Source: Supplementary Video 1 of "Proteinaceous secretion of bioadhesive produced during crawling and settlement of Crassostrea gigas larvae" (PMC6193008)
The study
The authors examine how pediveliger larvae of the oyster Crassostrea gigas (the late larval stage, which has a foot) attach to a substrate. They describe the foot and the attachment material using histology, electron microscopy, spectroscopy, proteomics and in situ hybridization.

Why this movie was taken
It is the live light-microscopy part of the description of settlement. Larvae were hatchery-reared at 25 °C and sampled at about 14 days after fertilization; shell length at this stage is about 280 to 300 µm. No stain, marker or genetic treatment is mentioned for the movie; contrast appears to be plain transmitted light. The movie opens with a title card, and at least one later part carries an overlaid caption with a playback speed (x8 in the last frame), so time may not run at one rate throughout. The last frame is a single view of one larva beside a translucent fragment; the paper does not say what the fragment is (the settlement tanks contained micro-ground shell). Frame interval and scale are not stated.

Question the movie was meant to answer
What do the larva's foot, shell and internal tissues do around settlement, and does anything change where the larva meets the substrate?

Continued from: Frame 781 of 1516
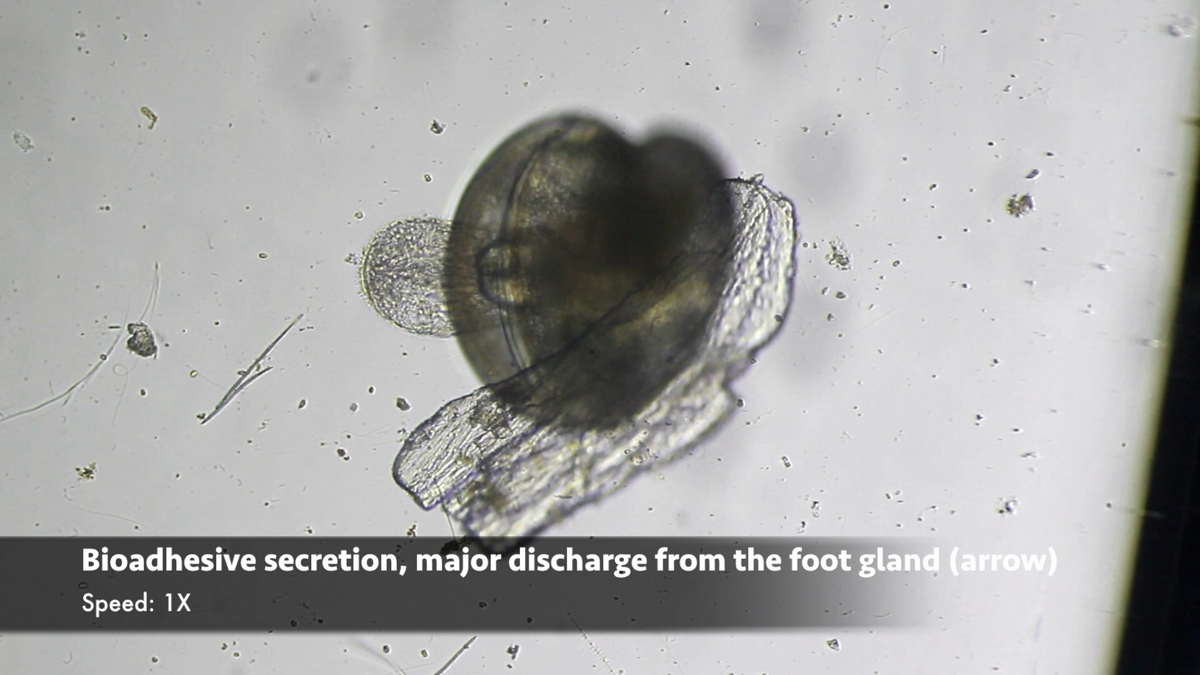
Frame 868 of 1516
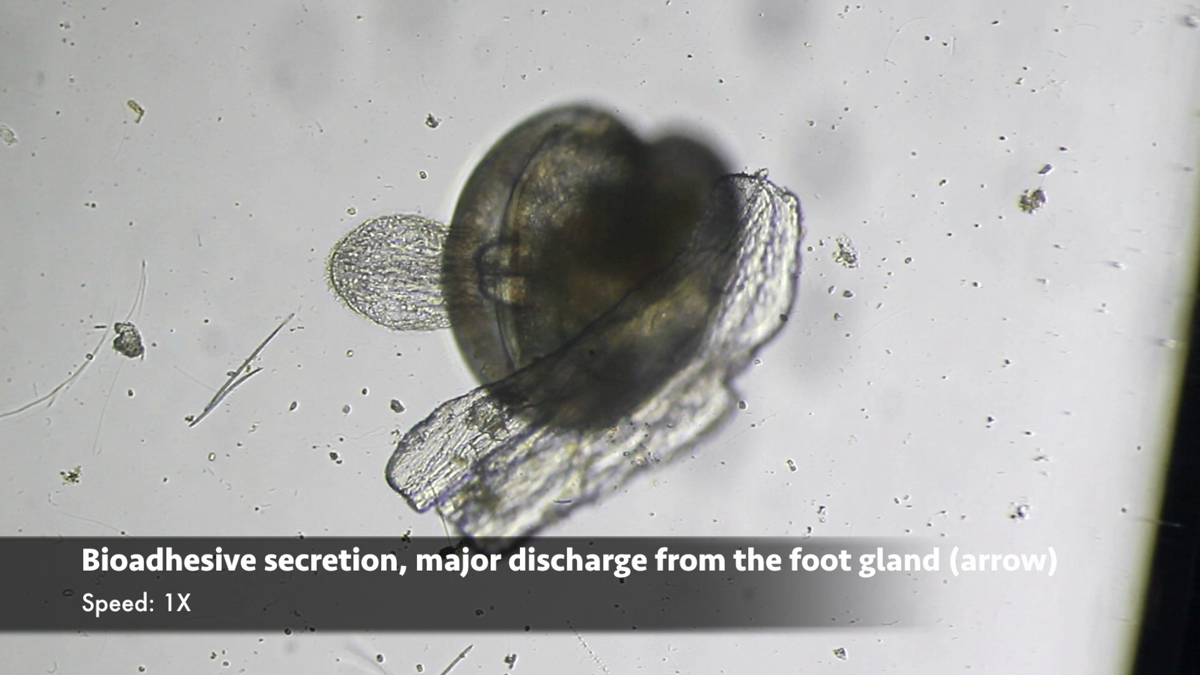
The larva now pushes its foot farther out instead of cycling it in and out with the shell. The foot lengthens a little, shortens again, then extends steadily to nearly a third longer than at the start of this interval, changing from a blunt dome to a longer oval whose tip passes the particles it had been working beside. The shell holds nearly the same position beside the fragment, and the gain in length exceeds the slight enlargement of the view. Body fluid forced into the foot, with its circular or transverse muscles narrowing it while the retractors relax, would probably produce this reach.

The advance means that any grip at the tip during the earlier rocking was reversible, or that the tip was never firmly held. Faint lengthwise lines now show in the foot, possibly muscle bundles or surface folds, and a fine fringe at its edge is probably cilia. There is still no arrow, plume or thread, so the captioned discharge has not visibly begun, although clear material could escape notice.

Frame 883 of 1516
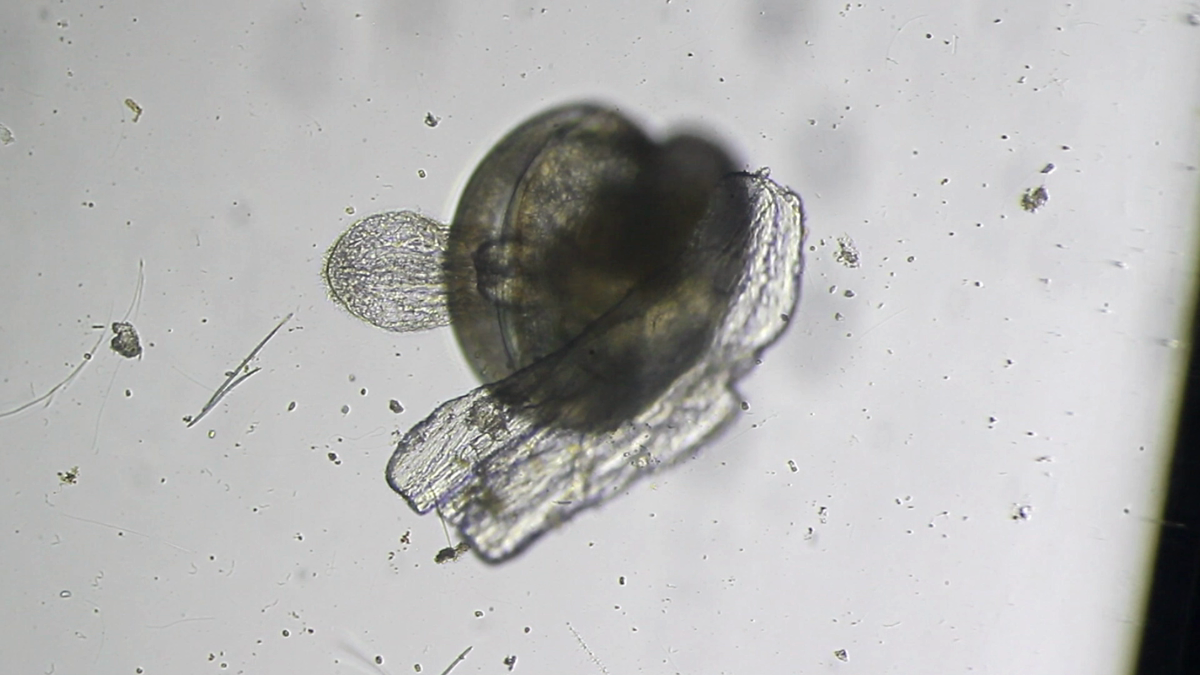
The larva holds its foot at full reach, and the extension described in the last note has almost stopped. The tip gains very little beyond the continuing slight enlargement of the view, and the shell neither rocks nor slides over the fragment. Keeping the foot out probably takes continued fluid pressure, with the retractors relaxed and the foot's own wall muscles keeping its shape. The lengthwise lines remain clear toward the base, which fits muscle bundles running back into the shell, though surface folds are still possible.

This pause would give gland cells time to release material against the substrate, but it could equally be sensory testing or rest between strokes. The caption fades without an arrow appearing, and no plume or film surrounds the foot. The fine strand beside a dark particle at the fragment's far end was already there and does not connect to the foot, so it is no evidence of discharge. A few still frames do not show cementation either.

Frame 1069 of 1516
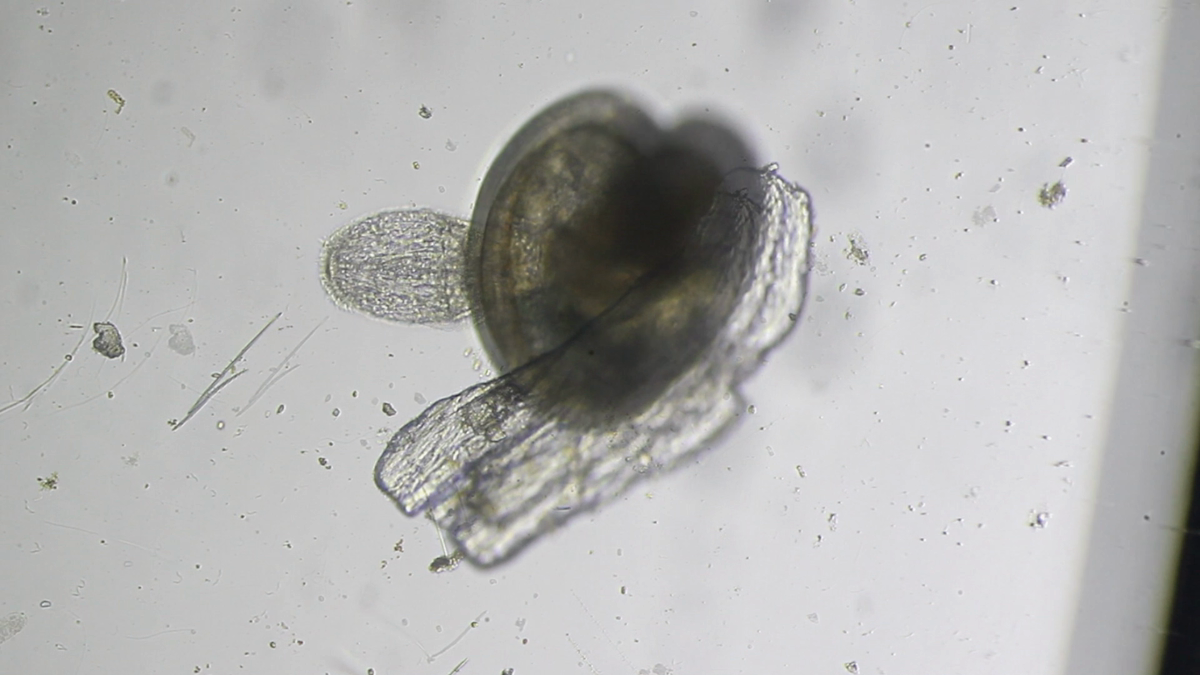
The larva rolls its shell back from the foot and brings a dark body to the gape, exactly where the authors' arrow marks their gland discharge. A two-lobed, dark-rimmed body had lain inside the valve margin at the foot's base. As the margin draws back, this body comes forward, reaches the margin, and by about frames 913 to 931 bulges past it as a dark, grainy mass with a fine ragged fringe. It then recedes or disperses, leaving dark lengthwise creases running into the shell by about 976. It could be the glandular base of the foot pushing out, dense secretion at its opening, or both. In this species one set of glands thought to make the cement lies near the foot's base (PMC7686737), so the place fits. Nothing can be seen left behind on the floor.

The foot tip meanwhile draws back by about 7% of the shell's length, then creeps out again. Because the shell has rolled away, the foot ends with slightly more showing than at the start. The few refractile specks just below its base were uncovered by this roll, as in the earlier rocking, so they are no evidence of new release. The shell still moves, so it is not cemented; the final doubled outlines are a dissolve to another shot.

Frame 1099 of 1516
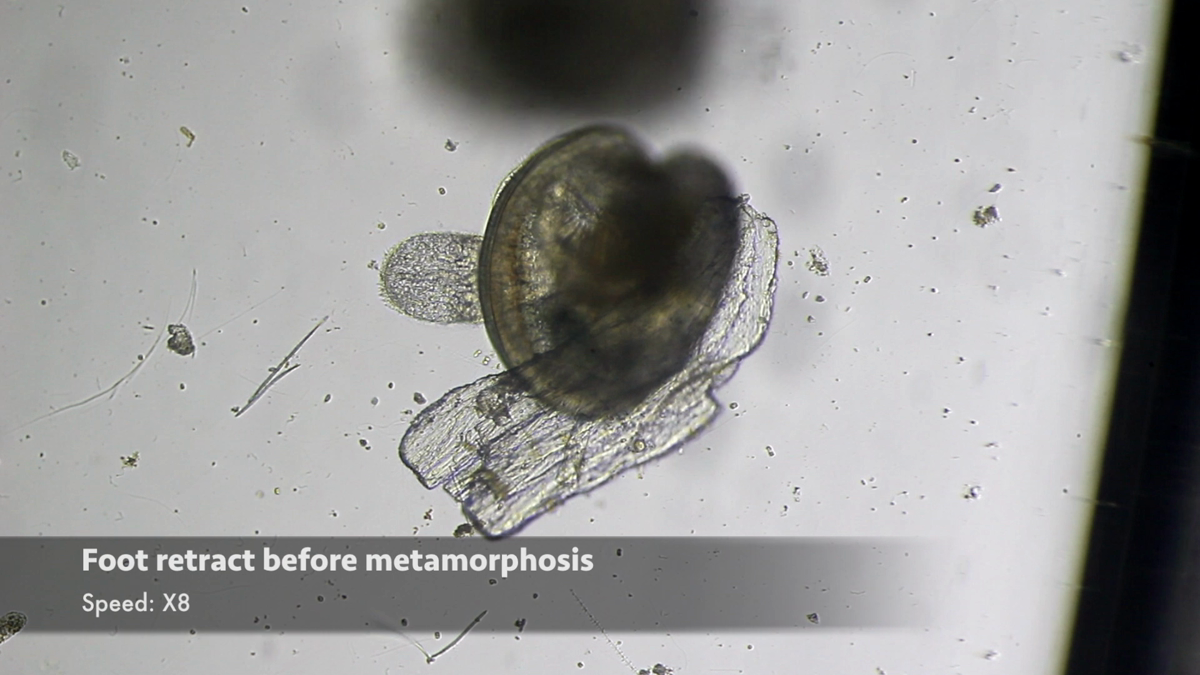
The larva begins this sequence with its foot partly drawn in but still well outside the valves, so the captioned retraction before metamorphosis is not yet complete. After allowing for the lower magnification, the foot is about a fifth shorter than before the cut, while shell and fragment keep nearly the same place among the same particles. Pedal retractors have probably pulled the tip back toward a nearly stationary shell. The shortening happened across the dissolve, so its duration is unknown, and within the new shot the foot stays steady even at 8x.

Withdrawal by muscle is quick and reversible, unlike the loss of the foot during metamorphosis, and this larva has already pulled its foot in while exploring. The small specks beside the foot's base remain where they were; they could be settled secretion or ordinary debris. The dark, blurred body that arrives last is probably another larva swimming above the focal plane, not part of this animal's response.

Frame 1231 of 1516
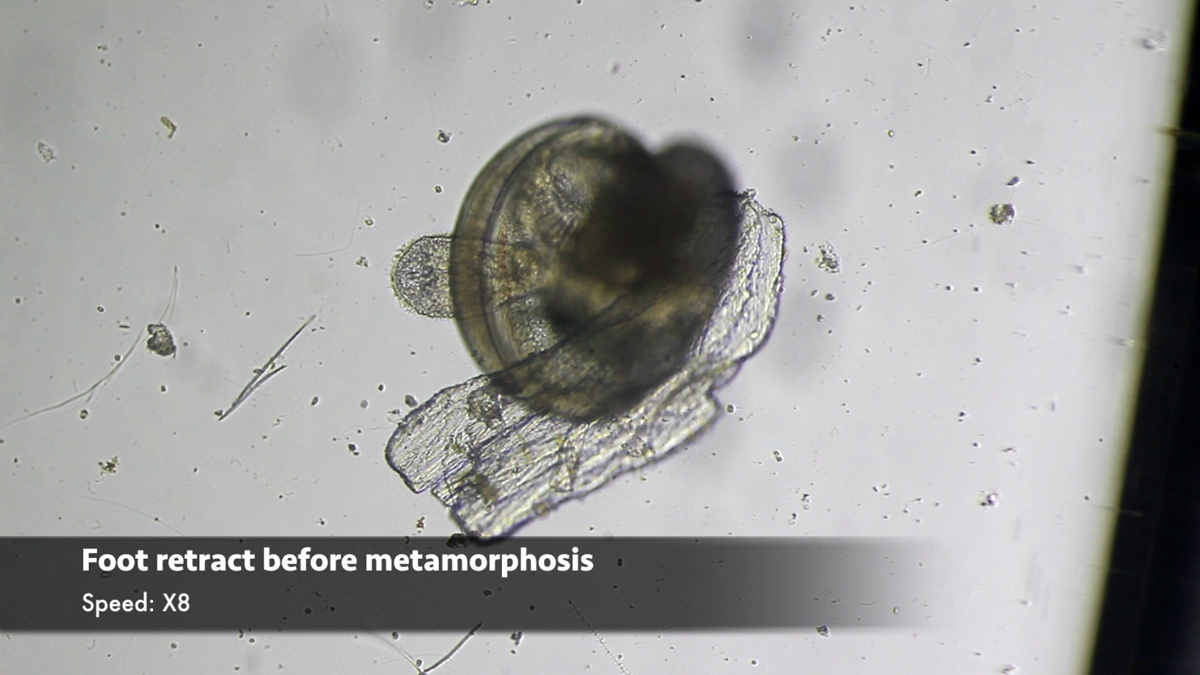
The larva draws its foot in in two steps, leaving a little over half of the earlier length outside the valves. First the tip backs away from its neighbouring particle while the valve margin hardly moves, quickly at the start and then slowing almost to a stop. This is probably pedal retractors shortening as fluid pressure falls, and any grip at the tip has been released. Later the shell rolls: one valve margin moves out over the foot's base and separates from the other, and the foot's outline can be followed beneath it. Retractors pulling on one side could cause this roll.

The specks by the foot's base can no longer be made out as the margin reaches their position, so shell movement hides them just as it had uncovered them. The shell still rolls beside a nearly stationary fragment, so it is not rigidly cemented, and muscular withdrawal alone does not show metamorphosis has begun.

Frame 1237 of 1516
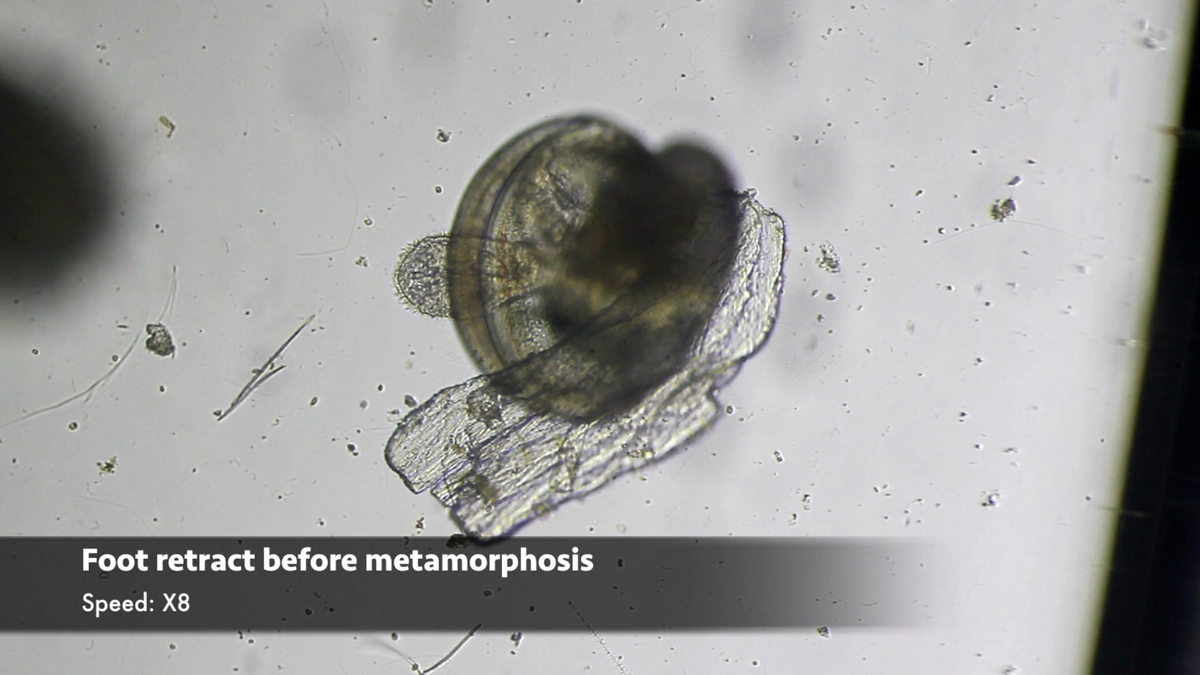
The larva keeps its partly withdrawn foot outside the shell, and the retraction is almost paused. The tip backs in only very slightly while the valve margin creeps outward over the base by about as little, so the slow shell roll may be continuing, with pedal retractors still holding tension. The rim of the foot keeps its fine fringe, probably cilia, which fits an intact working foot rather than one being broken down.

A dark, out-of-focus body, probably another larva swimming above, crosses over the shell and is leaving the field within a few frames. The resident larva neither snaps its valves shut nor jerks its foot in, so no startle response is visible, though 8x playback could hide a very brief one. Under the valve, a fan of fine lines lies beside the dark central tissues. It could be folded velum, gill rudiment or muscle, and this view cannot tell which.

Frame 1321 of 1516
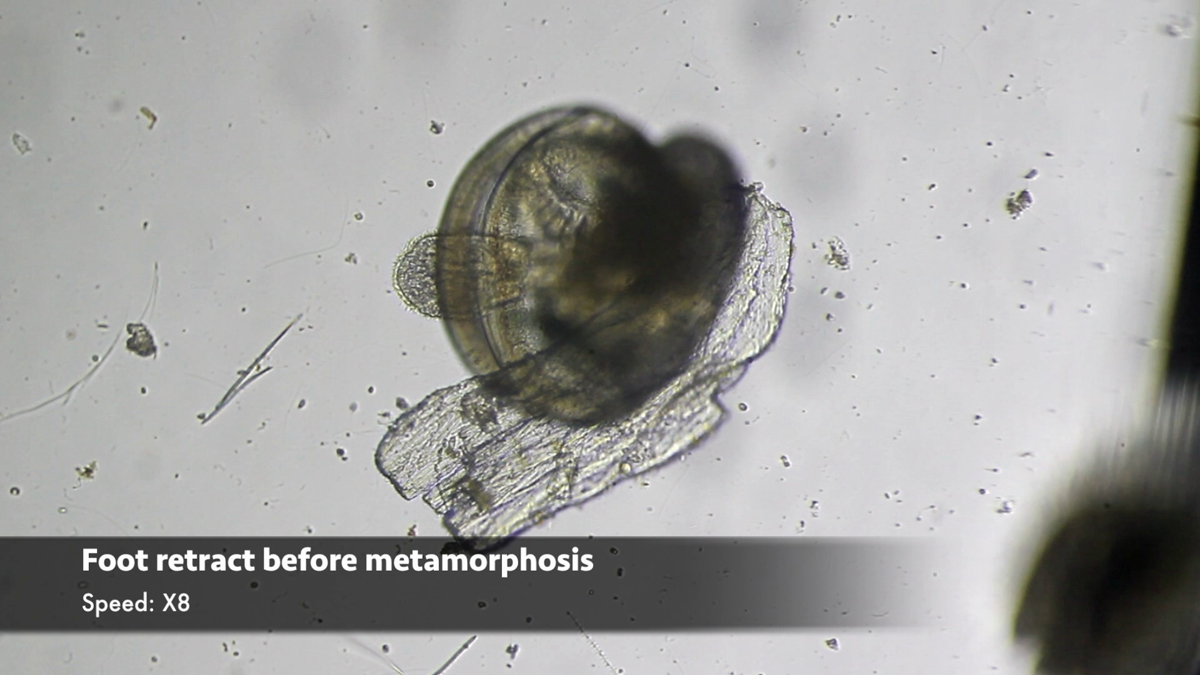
The larva resumes drawing in its foot slowly, shortening the exposed part by roughly a quarter after allowing for a slight enlargement of the view. The tip backs farther from its neighbouring particle while one valve margin edges outward over the foot's base, so retraction and shell roll both contribute. The two margins now stand farther apart, as expected if the roll continues. Sustained pedal-retractor tension probably drives both. The foot's lengthwise strands can still be followed beneath the valve and its outline is intact: it is being withdrawn, not visibly broken down.

The fan of radiating lines under the valve persists, but its identity remains open. Dark bodies again pass out of focus, and the latest has a hairlike fringe, probably velar cilia, supporting the swimming-larva reading. The resident shows no startle response and no velum outside its shell. No deposit appears at the fragment, and the slight continuing roll argues against rigid cementation.

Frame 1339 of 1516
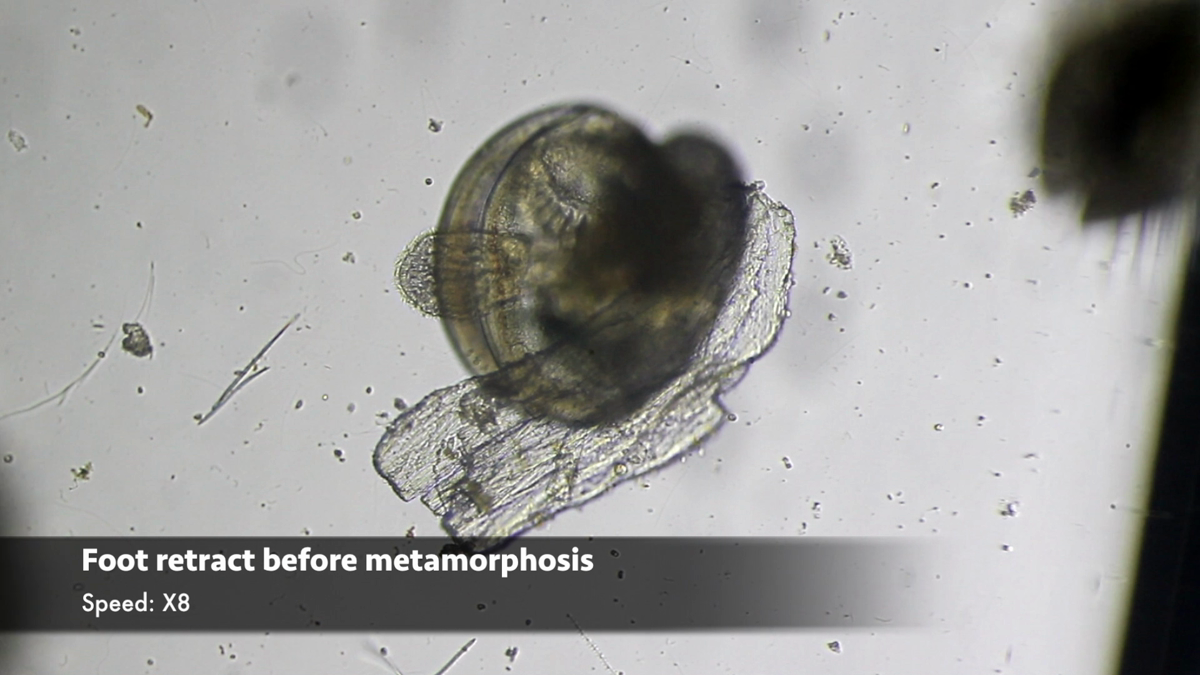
The resident larva almost stops retracting: its foot tip backs in by only a sliver, and the valve margins and shell hold their positions, so the roll has paused too. The pedal retractors are probably keeping the foot short without pulling it in further. The foot keeps its fringe and lengthwise strands, so this still looks like muscular withdrawal of an intact organ.

The passing bodies are now clearer. One shows a shell outline with tissue inside, and others carry a broad brush of long, streaming filaments on one side, which supports the reading that they are larvae swimming with the velum out. At one moment two are present together, but at 8x their paths cannot be followed between frames. Their neighbour beside the fragment shows only its foot, so swimming and substrate-bound behaviour coexist here. It does not visibly respond to them, and its stillness alone does not show cementation; no deposit appears.

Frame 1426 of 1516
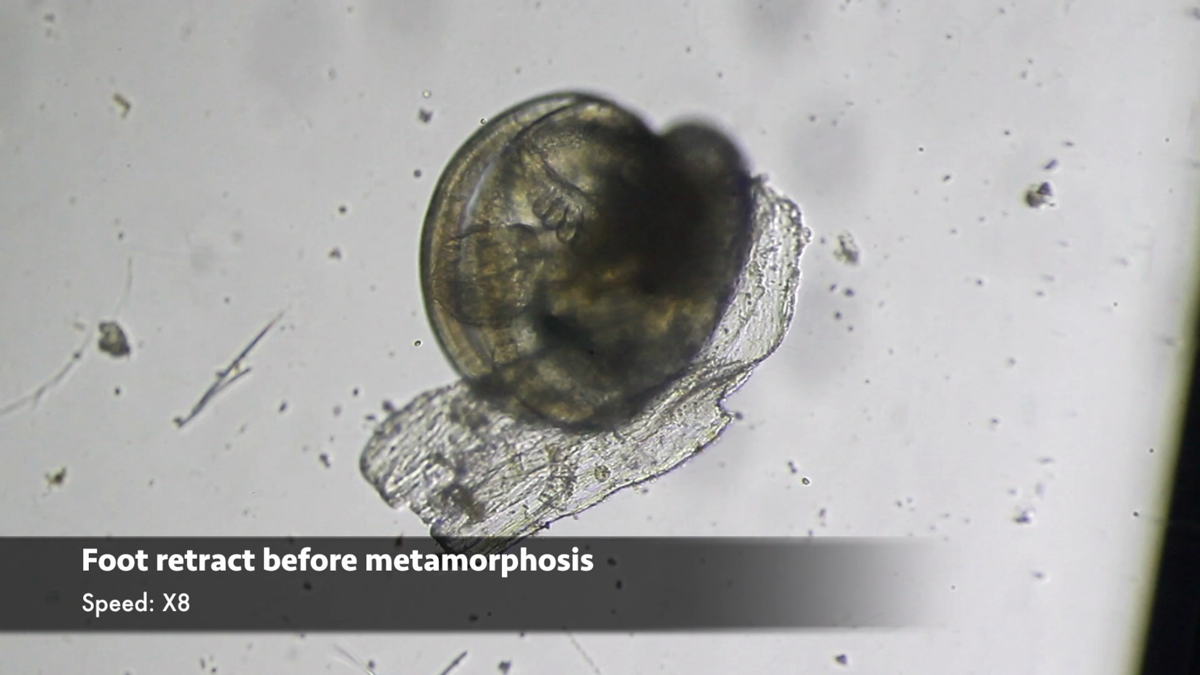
The larva completes the withdrawal: its foot, which had been creeping in, picks up speed at about frames 1345 to 1348, shrinks to a sliver in about 25 frames, then disappears behind the valve margin and stays there. Pedal retractors have probably shortened further, but the shell contributes too, its edge creeping outward a little more than the slight enlargement of the view explains. A rounded, streaked outline remains beneath the valve, probably the foot, so the organ is housed inside rather than lost. That makes this retraction, not yet the tissue breakdown of metamorphosis.

One swimming larva passes at the edge of the view just before the foot speeds up, and another crosses near the hinge as it does so. A startle contribution therefore cannot be excluded. However, the foot was already moving in, and several earlier passages, some directly over the shell, brought no sudden withdrawal, so chance overlap is at least as likely. A focus shift at the end resolves small loops where the radiating fan was, which favours gill rudiment over muscle, though tentatively. The shell settles against the fragment with no visible cement. This larva fully withdrew its foot earlier and re-extended it, so commitment is still unproven.

